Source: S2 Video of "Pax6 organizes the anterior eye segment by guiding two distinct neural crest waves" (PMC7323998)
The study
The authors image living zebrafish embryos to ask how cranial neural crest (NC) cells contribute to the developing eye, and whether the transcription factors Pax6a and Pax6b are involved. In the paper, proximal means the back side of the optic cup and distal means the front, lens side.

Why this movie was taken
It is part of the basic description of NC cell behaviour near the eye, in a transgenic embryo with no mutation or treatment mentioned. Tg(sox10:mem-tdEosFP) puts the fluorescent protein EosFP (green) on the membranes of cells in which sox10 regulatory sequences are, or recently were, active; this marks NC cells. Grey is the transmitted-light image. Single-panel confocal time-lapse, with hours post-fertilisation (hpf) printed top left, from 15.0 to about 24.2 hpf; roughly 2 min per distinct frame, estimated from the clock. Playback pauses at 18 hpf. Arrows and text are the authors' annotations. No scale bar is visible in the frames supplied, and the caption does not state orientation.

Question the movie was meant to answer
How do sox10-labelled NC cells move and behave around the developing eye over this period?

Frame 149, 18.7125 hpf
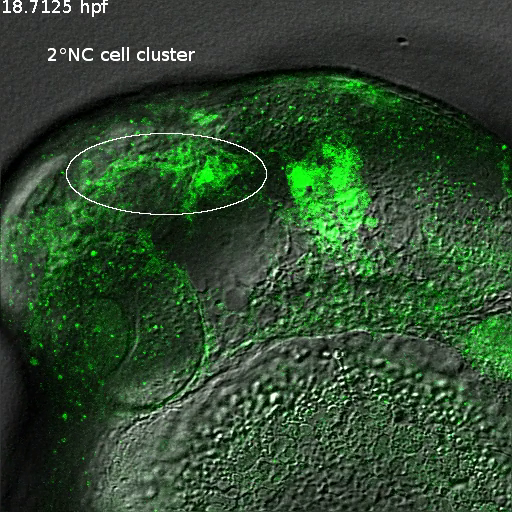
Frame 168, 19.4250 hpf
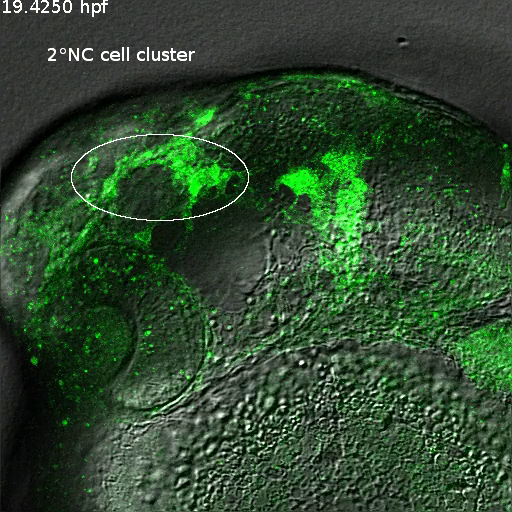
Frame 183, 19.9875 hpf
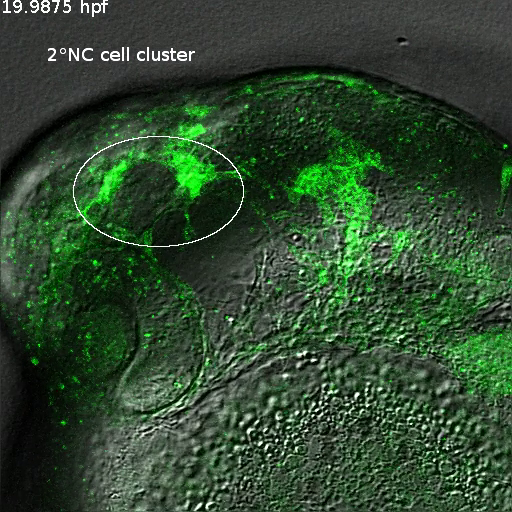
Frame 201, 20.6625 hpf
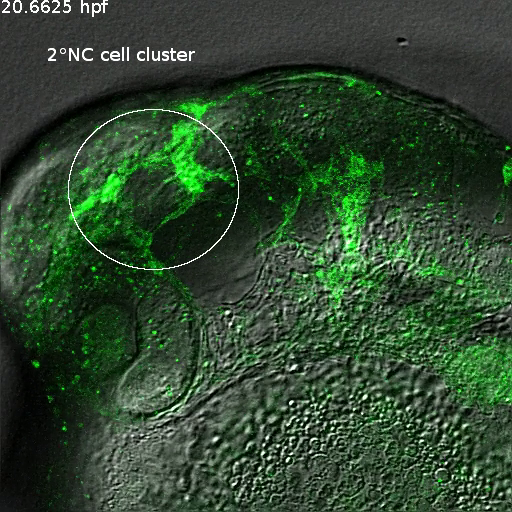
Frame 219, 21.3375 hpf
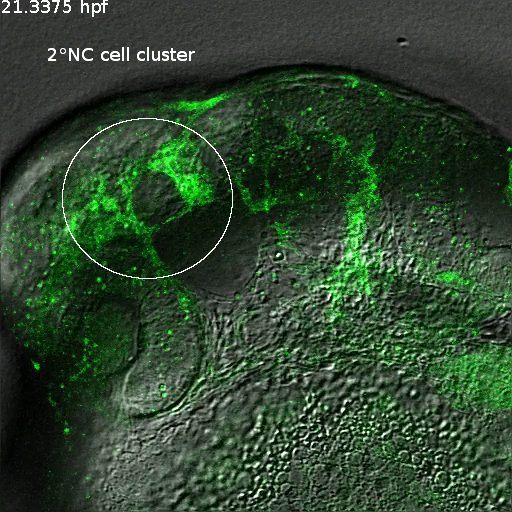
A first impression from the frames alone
Reporter brightness separates a bright dorsal NC population from a dim ventral one. From about 18.5 hpf the secondary cluster and wedge are intensely labelled, while the loosely packed cells between cup and yolk, where primary cells were heading, carry only faint label. In cranial NC generally, skeleton-forming ectomesenchyme lowers sox10 while pigment and neuroglial lineages keep it longer. The primary and secondary groups may therefore differ in fate or birth time as well as in route. This is inference: EosFP is stable, and depth, cell density and mesoderm in the ventral tissue could all create the contrast.

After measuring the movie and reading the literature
Late eye-bound crest cells keep sox10 on
The bright upper and dim lower neural crest cells in this movie fit late upper cells that still make the sox10 reporter and early lower cells that have mostly stopped, which the source paper already shows.

Neural crest cells reach the zebrafish eye in two waves. The first reader saw that after about 18.5 hpf a dorsal cluster and a more posterior wedge glow while tissue between optic cup and yolk is faint, and proposed that the groups differ in fate or birth time.

What could not be tested comes first. S2 is a rendered 2D movie, so depth cannot be corrected cell by cell, and no movie opened follows these cells to pigment, glia or skeleton.

The contrast itself is there. At frame 160 the 95th-percentile green signal is 161 in the cluster, 210 in the wedge and 54 in cup-to-yolk tissue; yolk is 36. But the views before and after 18 hpf are joined by a computed cross-fade, ventral tissue was not dimmer in the earlier view, a ventral-caudal patch stays bright, and some pixels are clipped. S2 alone cannot separate expression from depth, density or unlabelled mesoderm.

S9 gives a better test. Existing reporter was turned magenta at 17 hpf, so green was made later. In the WT-like embryo 20 of 24 cluster nuclei but 32 of 89 ventral nuclei were more than half green at 21.2 hpf; in the pax6a/b double mutant, 28 of 34 against 16 of 73. The gap survives brightness matching. At 18.0 hpf the counts do not differ in either embryo, and by 22.8 hpf 32 of 79 WT ventral nuclei exceed half green, so ventral cells are not all off. This is one embryo per genotype, with boxes rather than lineages. Rostral-dorsal nuclei stay magenta beside the cluster, so position alone is not the rule. S1 is mixed: 2°NC nuclei are brighter than eye-lateral ones from 18.6 to 22 hpf, but not at 17.3-18.0 or 23 hpf, and dimmer at 16.6 hpf.

The likeliest explanation is ordinary: late-wave cells still make sox10 reporter, while most early-wave and arch cells make little. How much of the S2 contrast this explains is unmeasured.

The authors already say this. Fig 1K-L and S2 Fig show 2°NC recovering green after conversion at 16-20 hpf and 1°NC and arches not. Fig 4 shows sox10 mRNA in the dorsal group at 18 hpf but leaves out the ventral tissue; S1 Fig makes no brightness comparison. Ventral ectomesenchyme losing sox10 from about 15.5 hpf was known (PMC3349740).

The fate part is untested. Tracked 2°NC mostly enter the distal eye (32 of 39), which does not fit a simple 'bright means pigment or neuroglia' rule. Real, with timing supported, fate open, and not new.

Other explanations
Depth, optical plane and cell density as the ONLY cause of the S2 contrast: about 7%. For: view change at 18 hpf, ventral not dimmer in the earlier view, crowded membranes in cluster and wedge. Against: ratio gap in brightness-matched nuclei. As a partial contributor: likely.
Unlabelled mesoderm in the ventral box: likely contributes to the S2 mean (inference). Against as sole cause: S9 has 62-96 detected ventral nuclei per frame from 19.5 hpf and most are under half green.
Bleaching or dilution by division: under 3% as main cause, since either lowers both colours rather than shifting the ratio, unless the two forms bleach differently by place; not tested.
Pure dorsal against ventral rule: not supported; in the WT-like embryo rostral-dorsal nuclei (n 12-17) have medians 0.41-0.48 beside cluster nuclei (n 28-31) at 0.58-0.68 (4 of 4 frames, p 0.002-0.03).
Skeletal against pigment/neuroglial fate: cannot tell.

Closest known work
Nearest: PMC7323998 (source; opened), same result with photoconversion and in situ; nothing is left as new in the timing claim.
PMC3349740, Das & Crump 2012 (opened): ectomesenchyme precursors begin to lose sox10 from about 15.5 hpf; id2a is restricted to sox10-positive non-ectomesenchyme by 16.5 hpf; Twist1 loss makes arch sox10 persist at 18 hpf. Same: sox10 on in dorsal, falling in ventral crest at this stage. Differs: arches and gene expression, not ocular waves. Left as new: nothing measured here, only the untested fate of the wedge.
PMC7266958 (opened): sox10 and other periocular markers 12-72 hpf; passages read do not separate the two waves by reporter brightness.
PMC8741273 (abstract opening only): single-cell first-arch crest; not opened.

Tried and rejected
Following brightness across 18 hpf in S2: invalid because of the cross-fade. Horizontal strips in S9: mixed rostral and caudal cells, replaced by cluster and ventral boxes chosen by eye. S1 colour-bar inversion: first attempt saturated at 1.0, second crashed; both discarded. S1 display luma used instead: weak, luma is nearly flat over the blue-green range, and the boxes follow the printed outlines only roughly.

